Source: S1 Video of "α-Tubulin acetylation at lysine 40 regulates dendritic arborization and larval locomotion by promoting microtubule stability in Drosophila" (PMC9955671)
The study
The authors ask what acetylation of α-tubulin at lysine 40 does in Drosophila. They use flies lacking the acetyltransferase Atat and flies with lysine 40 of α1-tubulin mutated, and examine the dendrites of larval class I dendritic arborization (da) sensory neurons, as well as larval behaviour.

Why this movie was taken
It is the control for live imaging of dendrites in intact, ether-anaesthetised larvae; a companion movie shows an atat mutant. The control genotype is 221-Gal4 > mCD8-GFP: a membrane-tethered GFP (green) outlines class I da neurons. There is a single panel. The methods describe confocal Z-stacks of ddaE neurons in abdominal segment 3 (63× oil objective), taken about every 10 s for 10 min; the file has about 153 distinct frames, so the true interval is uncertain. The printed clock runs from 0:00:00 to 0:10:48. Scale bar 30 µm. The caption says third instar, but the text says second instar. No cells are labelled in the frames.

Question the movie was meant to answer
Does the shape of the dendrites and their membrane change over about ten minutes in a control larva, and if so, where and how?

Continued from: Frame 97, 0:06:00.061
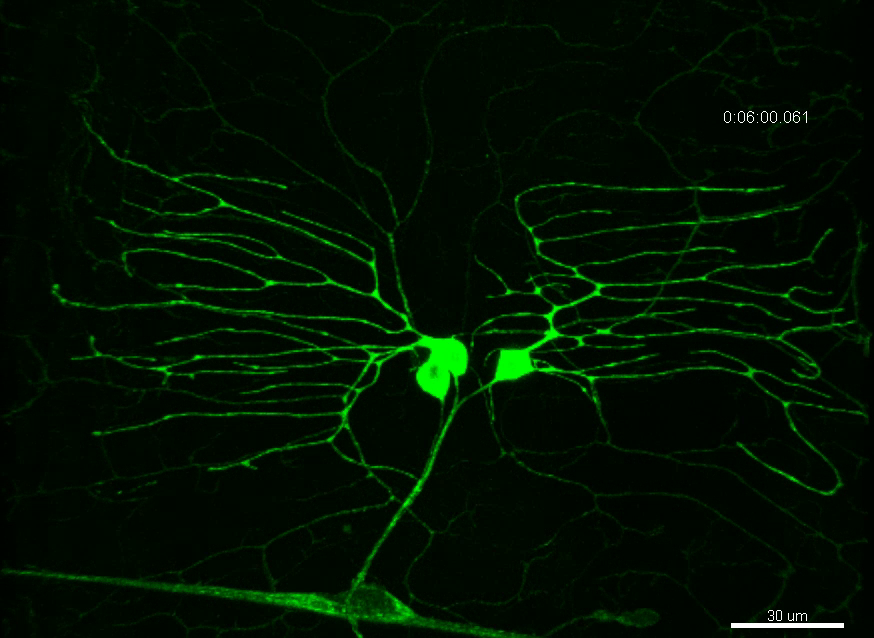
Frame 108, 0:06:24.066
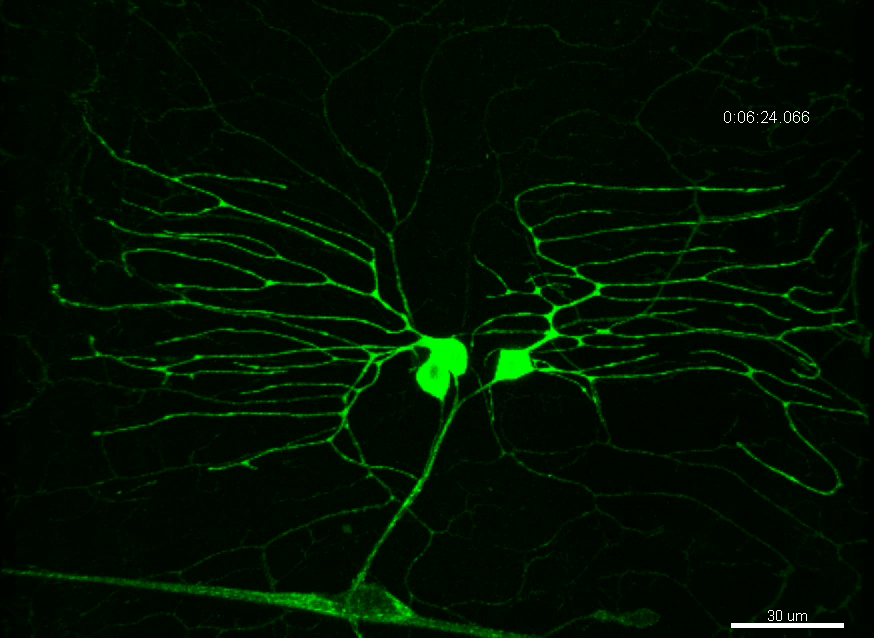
The control class I neurons do not visibly remodel over this 24 s step, to 6 min 24 s. In the arbor beside the two-lobed cluster, the side branches keep their forks and free ends, and the fine twigs nearest the cell bodies neither lengthen nor withdraw. The bipolar, probably bd, neuron and the axon bundle are also nearly still, so the arbors again face little strain.

The dendrites have also come through more than six minutes of ether and repeated laser exposure without progressive beading or breaks. In other work, stressed or injured dendrites swell into beads and fragment as their microtubules fail, so these neurons are probably still healthy, and their stillness is unlikely to reflect obvious damage. Ether could still quiet activity-dependent movement, which this control cannot exclude. The small mCD8-GFP thickenings, many at branch points, stay where they are, fitting fixed local geometry rather than membrane travelling along the branch.

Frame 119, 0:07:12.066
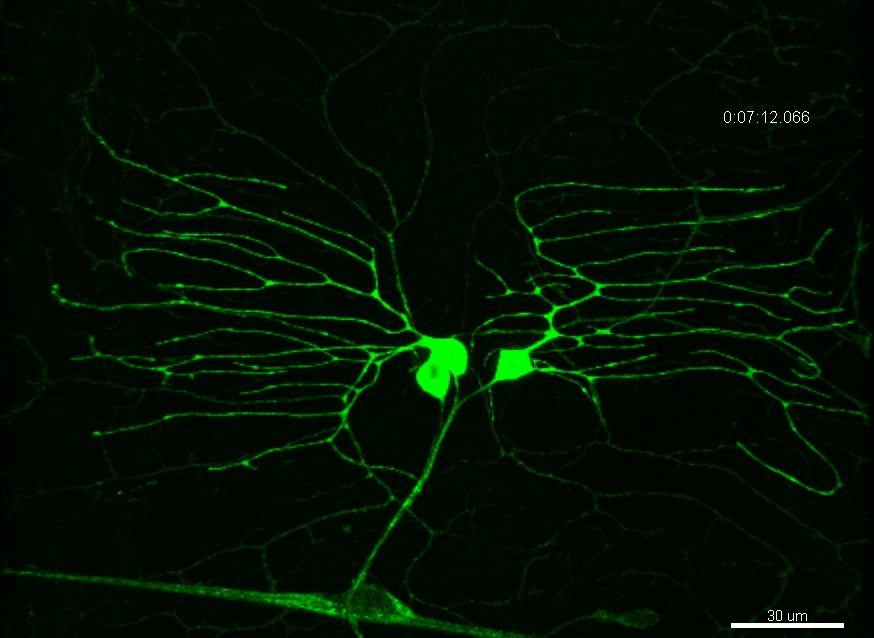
The control class I neurons still hold their shape at 7 min 12 s, and the bipolar, probably bd, neuron and axon bundle barely move. In the arbor beside the two-lobed cluster, branch points and clear free ends match to within roughly half a micrometre across both 24 s steps, so no resolved tip makes net progress faster than about half a micrometre per minute.

A fixed membrane outline need not mean a fixed skeleton. In other work, microtubules keep growing in class I dendrites throughout larval life (PMC8496546), and in larval da dendrites almost all growing ends head toward the soma, 53 of 55 in one count (PMC1868948), so polymerisation would not generally push tips outward. Such turnover probably continues here, but mCD8-GFP cannot show it. Some weakly labelled, probably class IV segments look shorter or fainter along unchanged paths. The signal has been declining across the whole field, so bleaching is a likelier reason than retraction.

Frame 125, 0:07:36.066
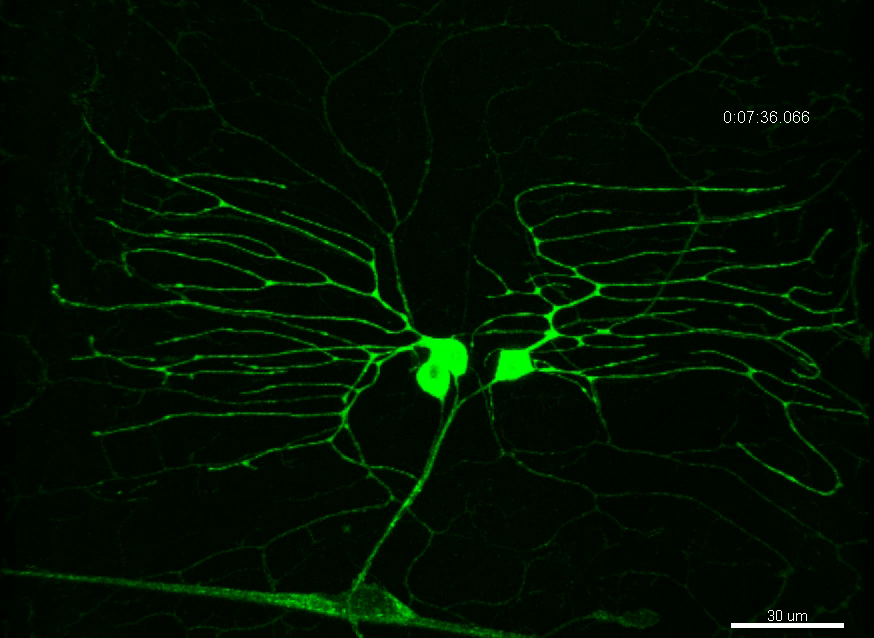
The control class I neurons stay still through this single 24 s step, to 7 min 36 s, and the bipolar, probably bd, neuron and axon bundle stay with them. Around the two-lobed cluster, the primary branches, the curved branch carrying the lower side branches and the axons joining the bundle keep their course and width. One lower side branch looks fainter toward its free end, but its path is unchanged and one time point cannot separate slight withdrawal from a focus or signal change.

The arbors are also being seen without their normal load. No crawling contraction passes through the anaesthetised body wall, so the dendrites are not folded and stretched as they would be in proprioception. The movie therefore tests whether resting dendrites remodel spontaneously, not whether they resist or recover from repeated bending, where microtubule acetylation might matter more.

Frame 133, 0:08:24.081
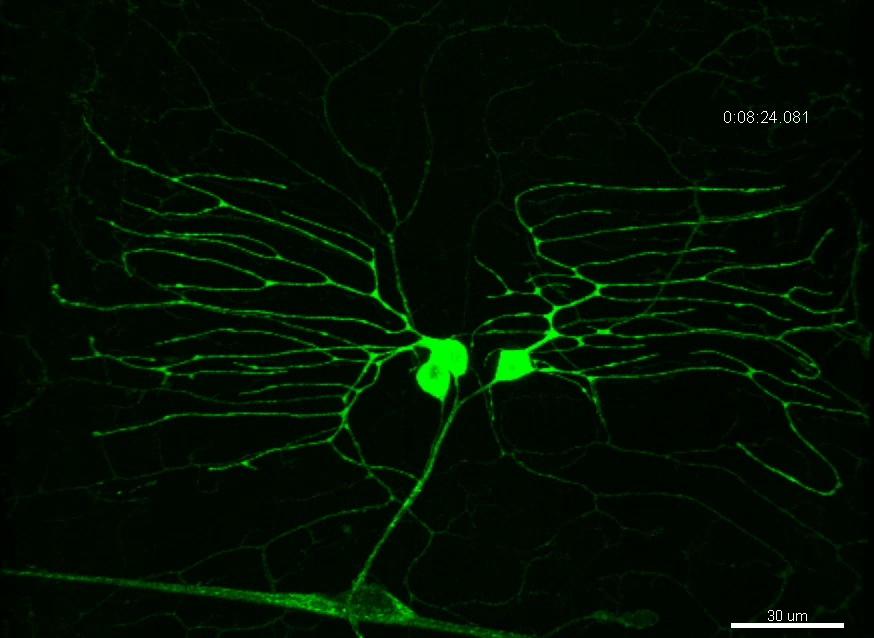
The control class I neurons again keep their form over two 24 s steps, to 8 min 24 s. In both arbors the primary branches, the curled twigs near the single cell body and the free side-branch ends hold their places. The lower side branch that looked fainter last time can now be followed slightly farther along the same path, so changing signal or focus is likelier than withdrawal. The dim, probably nuclear patch in the two-lobed cluster looks more mottled but keeps about the same size, and the cell outline stays fixed, so this is more likely changing signal or focus in a nearly saturated soma than a change in the nucleus.

This stillness does not mean that growth has ended. In other work, class I arbors enlarge with the larva over days. Spread over eight minutes, that would probably add only a fraction of a micrometre, below what is resolved here. The movie therefore argues against rapid remodelling, but not against slow scaling or membrane turnover within an unchanged outline.

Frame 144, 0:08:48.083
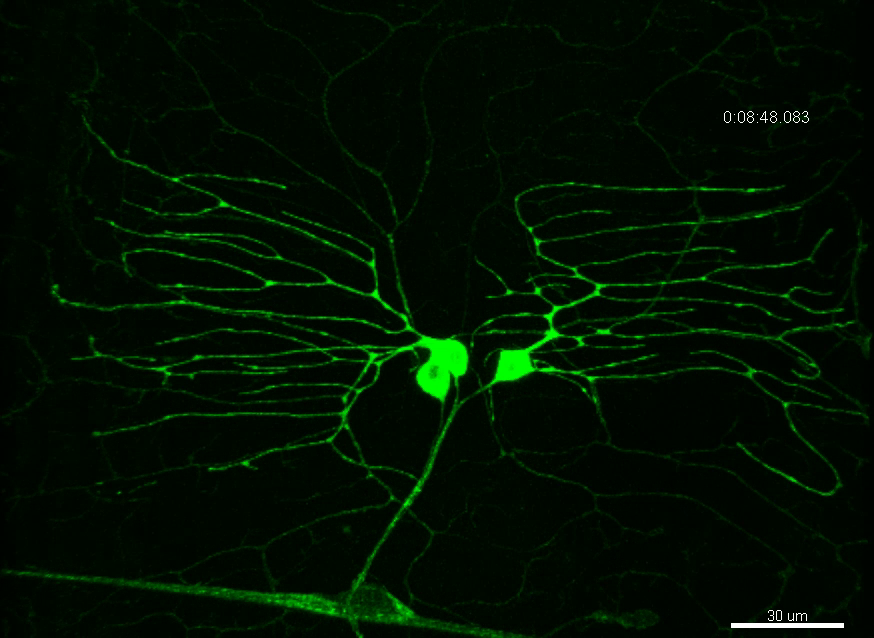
The control class I neurons still hold their shape over this 24 s step, to 8 min 48 s, and no new side twig sprouts from their shafts. Around the single cell body, the curled twigs and small closed-looking meshes of branches keep their forks, gaps and free ends, and the bipolar, probably bd, neuron and axon bundle hardly move.

The dim, probably nuclear patch in the two-lobed cluster looks slightly larger and darker inside an unchanged cell outline, and a fainter patch is now visible in the other lobe as well. Both lobes have been near saturation, so bleaching is probably uncovering the two nuclei, with small focus changes added, rather than the nuclei enlarging. Faint lower branches beside that cluster also look a little more continuous along their old paths, again too little to be growth.

Branch geometry probably affects how body-wall folding deforms a class I neuron, so a fixed outline at rest could help keep its proprioceptive response consistent. This movie does not measure that response.

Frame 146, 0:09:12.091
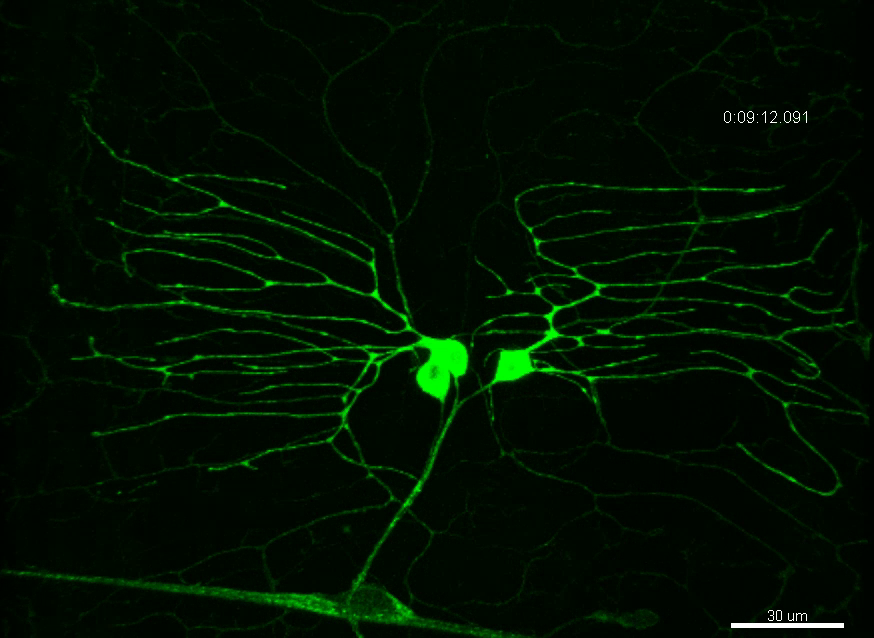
The control class I neurons hold their shape through another 24 s, to 9 min 12 s, including where their dendrites bend most sharply. In the arbor of the single cell body, the distal branch that doubles back into a hook keeps its curve, its free end and its narrow gap from the neighbouring twig, and the long looped branch stays equally bent. A process under tension and held only at its base would tend to straighten or shorten, so these bends are probably held along their length by epidermis and matrix, with the internal skeleton perhaps helping. mCD8-GFP shows neither, and without a cut or a pull the movie does not measure tension.

The weakly labelled, probably class IV branch still crosses the side branches at the same points, and the bipolar, probably bd, neuron barely moves. Slight dimming of faint twigs follows unchanged paths, so it does not indicate retraction.

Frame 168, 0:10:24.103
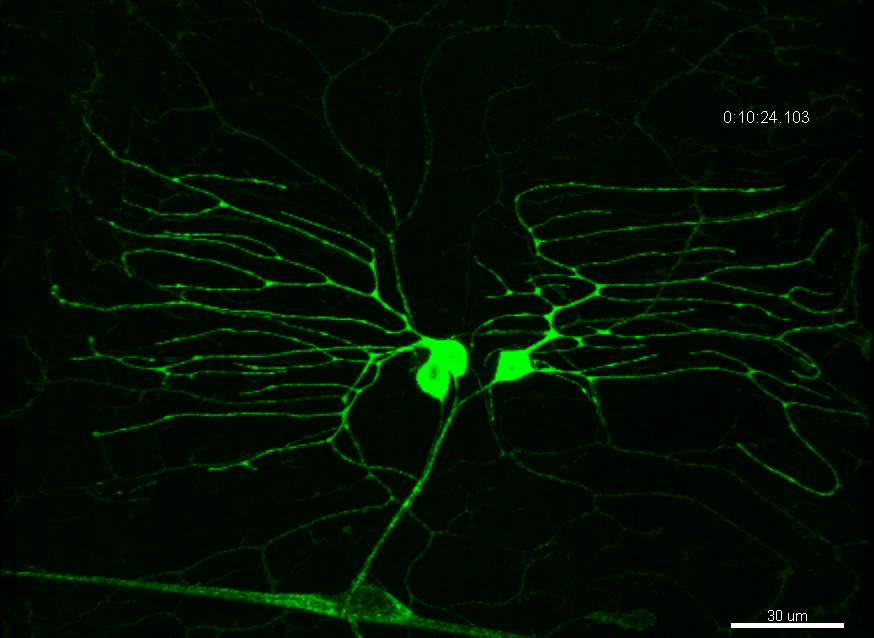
The control class I neurons still do not remodel over three 24 s steps, to 10 min 24 s. In the arbor of the single cell body, the long parallel side branches, the small meshes near the soma and the hooked distal branch keep their ends and forks. The bipolar, probably bd, neuron and axon bundle are also nearly still.

The small mCD8-GFP-rich stretches along the uppermost side branch stay in place throughout, so they are probably fixed differences in branch calibre or local membrane rather than slow-moving swellings. The membrane itself need not be still. In other work, mCD8-tagged membrane starts to refill a bleached ddaE branch point within 6 s (PMC3570434), and motor-driven cargo can move at around a micrometre per second, so lipid, protein and vesicles could exchange between time points unseen, inside a steady outline.

Several weakly labelled, probably class IV twigs look dimmer along unchanged paths. The signal across the field hardly falls over these steps, so a small local focus change fits better than bleaching or retraction.

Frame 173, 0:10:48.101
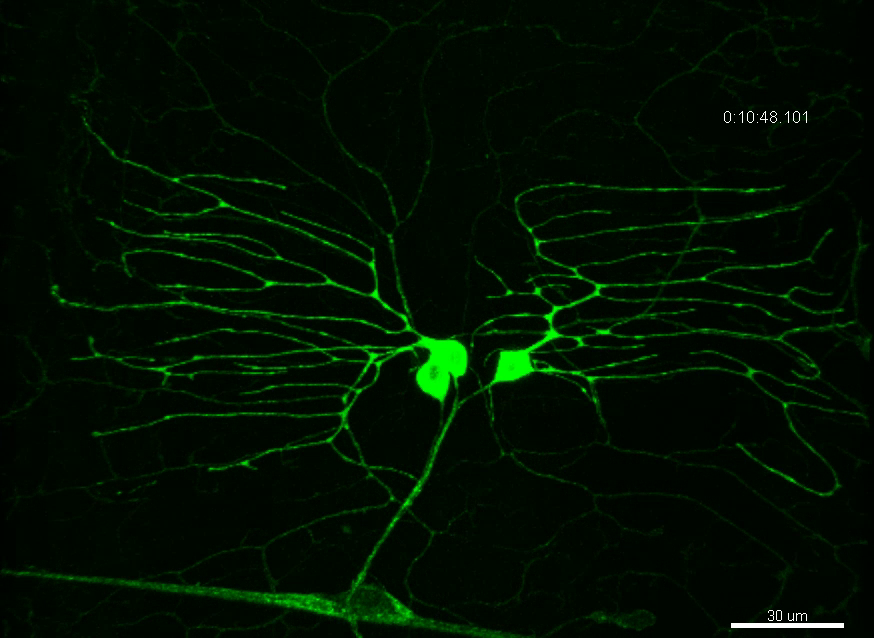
The control class I neurons end the recording, at 10 min 48 s, without a new or lost branch. Over this last 24 s, the primary branches around both cell bodies, the curled twigs of the single cell body and the axons joining the bundle keep their forks, ends and width.

In this larva, then, the branching pattern stays fixed for nearly eleven minutes, but the tissue under it does not. After the early slip of the bipolar, probably bd, neuron, one far-edge tip of the two-lobed cluster's arbor is still about 0.8 µm longer than at the start. Since 48 s, the loop on the other side has crept about 2 µm toward its soma together with the probably class IV branches beside it. The inner arbors hardly followed, probably because epidermis and matrix hold them, with microtubules perhaps adding stiffness inside.

Because α-tubulin acetylation is neither seen nor altered here, its part remains open. The useful prediction is comparative: if the mark helps keep dendrites steady, an *atat* mutant should show new protrusions, membrane swellings or tip movements that exceed these shifts and do not follow the neighbouring tissue.

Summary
Class I da neurons are proprioceptors whose comb-like dendrites lie beneath the epidermis. In other work, ddaD and ddaE fold as crawling contractions pass and are active in sequence (PMC6624193). Here the larva is anaesthetised, so the dendrites are seen near rest, outlined by mCD8-GFP.

Both arbors, probably ddaD and ddaE, were already elaborate at 0:00 and neither gained nor lost a branch by 10:48. The body wall moved beneath them. The bipolar, probably bd, neuron and nearby axon bundle slipped about 2 µm between 1:12 and 2:00, mostly in the first 24 s. They returned in steps: the sideways shift was about half undone by 3:12 and mostly undone by 4:48, leaving the neuron almost a micrometre farther from the class I cell bodies. The inner arbors hardly followed, but their edges did. One far-edge tip beside the two-lobed cluster's arbor lengthened from 6.3 to about 7.4 µm beyond its fork by 1:36, partly recoiled, and remained about 7.1 to 7.4 µm from 2:48. On the other side, the loop crept about 2 µm toward its soma after 0:48, together with neighbouring, probably class IV branches.

Attachment to epidermis and matrix probably holds most of each arbor, perhaps helped by internal microtubules, though neither is visible. The mCD8-GFP signal fell by roughly a quarter, mainly before 8:48, so bleaching explains much of the dimming of faint twigs.

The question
In this control larva, class I dendrites form no new branch, protrusion or lasting membrane swelling over 10 min 48 s, and no mCD8-GFP bulge is seen to travel. Their shape does change slightly at the arbor edges: one tip lengthens by about 0.8 µm and one loop shifts and narrows by about a micrometre. These changes occur where the tissue beside them also moves, so strain is the likelier cause, though slight growth of the tip cannot be excluded.

The movie answers clearly for membrane protrusions or branch changes larger than about a micrometre. It samples 28 time points 24 s apart, so brief probing or fast vesicle traffic could be missed, and near-saturated cell bodies hide membrane changes. This is one anaesthetised larva, and acetylation was not altered, so its role requires the *atat* comparison.

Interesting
1. The bipolar neuron jolted at 1:36 and a class I tip at the far edge lengthened in the same 24 s, while inner branches stayed put. Strain may enter the arbor mainly at its edge. I am confident of both movements, but less sure that one pull caused them. Imaging muscle and epidermal markers together, with and without integrin knockdown in the neuron, would test this.

2. Faint, ragged membrane near the outermost tip of the upper branch beside the two-lobed cluster shifts by about a micrometre and changes its curve, mainly between 1:36 and 3:36. It is probably a class IV twig carried by the same tissue movement, but dynamic growth or a focus effect is possible. My confidence is low. A separate class IV marker with finer time and depth sampling would decide.

3. The loop of the single cell body's arbor kept its overall bend while moving about 2 µm with its surroundings; its free end moved less, so it narrowed slightly. It may be held along its length rather than only at the base. The movement is clear, but the mechanism is a guess. Laser cutting beside the bend should show little recoil if attachment holds it; repeating this in *atat* mutants would probe the skeleton's contribution.

